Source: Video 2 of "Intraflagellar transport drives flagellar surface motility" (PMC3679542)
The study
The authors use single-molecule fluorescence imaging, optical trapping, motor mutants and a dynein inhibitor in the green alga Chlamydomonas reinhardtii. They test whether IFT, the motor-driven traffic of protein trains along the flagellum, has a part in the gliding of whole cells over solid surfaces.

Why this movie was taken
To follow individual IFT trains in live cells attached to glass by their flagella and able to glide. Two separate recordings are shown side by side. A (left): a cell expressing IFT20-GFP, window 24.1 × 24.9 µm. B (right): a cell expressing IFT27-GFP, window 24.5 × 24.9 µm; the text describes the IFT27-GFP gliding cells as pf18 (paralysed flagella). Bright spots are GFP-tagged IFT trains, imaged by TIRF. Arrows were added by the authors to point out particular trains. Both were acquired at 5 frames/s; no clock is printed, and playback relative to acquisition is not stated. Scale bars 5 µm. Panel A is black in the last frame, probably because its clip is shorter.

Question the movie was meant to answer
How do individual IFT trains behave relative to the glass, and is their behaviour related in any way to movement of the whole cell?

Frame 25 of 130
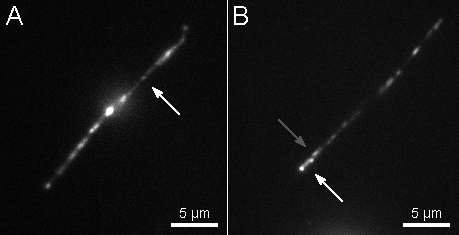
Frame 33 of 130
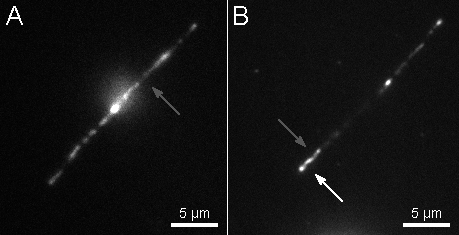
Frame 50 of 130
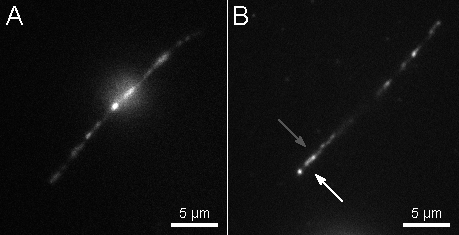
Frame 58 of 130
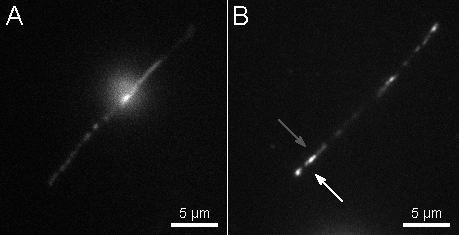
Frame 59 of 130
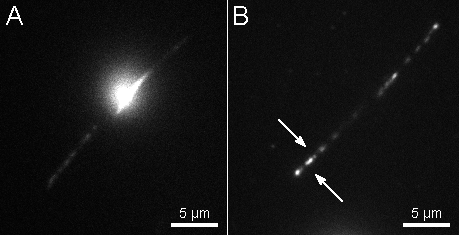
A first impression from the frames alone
Glide speed follows the number of trains the authors mark as held: one gives creep, two give a full glide, one again gives slowing and a stop. Seen: with one arrow lit (from about frame 19) the cell is still or creeps at about 0.2 µm/s. The second arrow lights at frame 59, motion resumes near frame 67 and reaches about 1 µm/s. One arrow fades by frame 104, and the cell slows and stops while the other stays lit. Inference: a threshold number of anchored trains may be needed against drag or opposing pull. A's glide at about 1.8 µm/s with one arrowed train shows that number alone does not set speed. Arrow timing is the authors' annotation and may not capture all held trains.

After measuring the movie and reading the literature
Marked trains do not set gliding speed
A gliding algal cell moves fastest while two held transport trains are marked, but only 1 of the 5 marker switches in this movie comes with a prompt change in speed, and in both glides the cell slows before a marker fades.

The claim that gliding speed follows the number of marked trains fails its main test. Across the two cells of this movie the authors' arrows switch five times. Only one switch, the lighting in panel A, is met by a speed change within half a second. In both glides (2 of 2) the cell slows before an arrow fades, by 0.7 s in A and 1 s in B. A proper count of held trains could not be made: the automatic count was unstable.

What is seen in B is rest, creep at 0.2 um/s, a pause, a glide up to 1.1 um/s and a stop. Peak speed does fall under two arrows. Yet those two arrows cover everything from standstill to peak, and one arrow covers rest, creep and slowing. In A, one marked train goes with 1.6 um/s, though in a different cell and strain.

The arrows also simplify. Figure 2B appears to be this recording, and its schematic traces three held trains. Its legend says the cell glides until it reaches them. The tip midpoint ends about 1 um from the nearer held site. I take arrival as the likely reason for the final stop, in this one glide. Contact is inferred, since the body is outside the TIRF field, and nothing was perturbed.

Several measurements go against a simple arrival story. The first slowing, at frame 97, starts about 3 um short. Brightness at the held sites had then fallen by about 40%, so a train may have been lost unmarked; but the signal was highest while the cell stood still at frame 60. By my reading one traced train ends near frame 109, just before the slowing at 111. The trailing flagellum is also bent at that time. These leave room for some effect of held number, without showing it.

I withdraw one suggestion. A bright train held in the trailing flagellum moved on near frame 42, close to the start of creep. It was travelling from base to tip, so it is not a dynein pull opposing the glide, and the two tips disagree on whether creep began before or after it left.

The paper already reports single- and multiple-train glides, the stop on arrival or release, and control of direction by number. I found no plot of speed against number there, nor in seven searches. That remains an open question which this movie, with one glide per cell, cannot answer.

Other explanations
1. Held number sets speed or a threshold (first reader), about 15%. For: peak speed under two arrows; held-site brightness falls before the slowing at 97; a traced train ends near 109 and slowing follows at 111. Against: 1 of 5 arrow switches matched; 2 of 2 fades preceded by slowing; 0 to 1.1 um/s under the same two arrows; one marked train goes with 1.6 um/s in A. A fair test needs a blind count of held trains in many glides; mine could not be made reliable.

2. Balance of pulls between flagella, about 10%. For: stationary unmarked features at 5.2 and 10 um in the trailing flagellum; the paper proposes such a balance. Against: they persist through rest and glide and may be patches of close contact. The bright train held there at 35-41 came from the base and went on to the tip, so it is ANTEROGRADE, not a dynein-driven opposing pull; its release (41-42) falls between the two tip estimates of creep onset, so order is unresolved.

3. Bending or lifting of the trailing flagellum, or drag, for the slowing at 97, about 12%: bending is visible at 90-105; cause untested.

4. Focus, drift or clip artefact, about 3%: both tips move together and no frames repeat.

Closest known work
Nearest: PMC3679542 (source, opened). Same recording, single- and multiple-train glides, arrival stop, number-based direction. Left over: nobody there plots speed against held number, but this movie does not establish such a relation, so nothing new is claimed.
PMC7759384 (opened at matching passages): gliding and IFT speed unchanged in N-glycan mutants; no held-train count seen.
PMC12021028 (opened at matching passages): gliding without FMG1, wide speed spread (0.68 +/- 0.78 and 0.97 +/- 1.00 um/s); no held-train count seen.
Seven searches returned nothing on speed against held number, in open titles and abstracts only.

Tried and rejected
Withdrawn: my earlier idea that release of a bright trailing-flagellum train freed the cell to creep; that train is anterograde and the order is unresolved. Narrowed: creep onset now 35-44, and arrival now explains the final stop in B only. The first tip finder broke at the cell-body gap. Automatic counting of stationary features found the known 5.2 and 10 um lines but gave unstable counts, so no number-speed statistic was computed. Video 5: 1.1-1.25 um/s at 35-37 s falling to 0.3 by 39-42 s, held number not scored. Arrow-train tracking in A by brightest pixel jumps at some frames, so its departure (about 27-29) was read from the kymograph. Videos 1, 3 and 4 were not opened; from their captions they are bead, bright-field and inhibitor recordings.

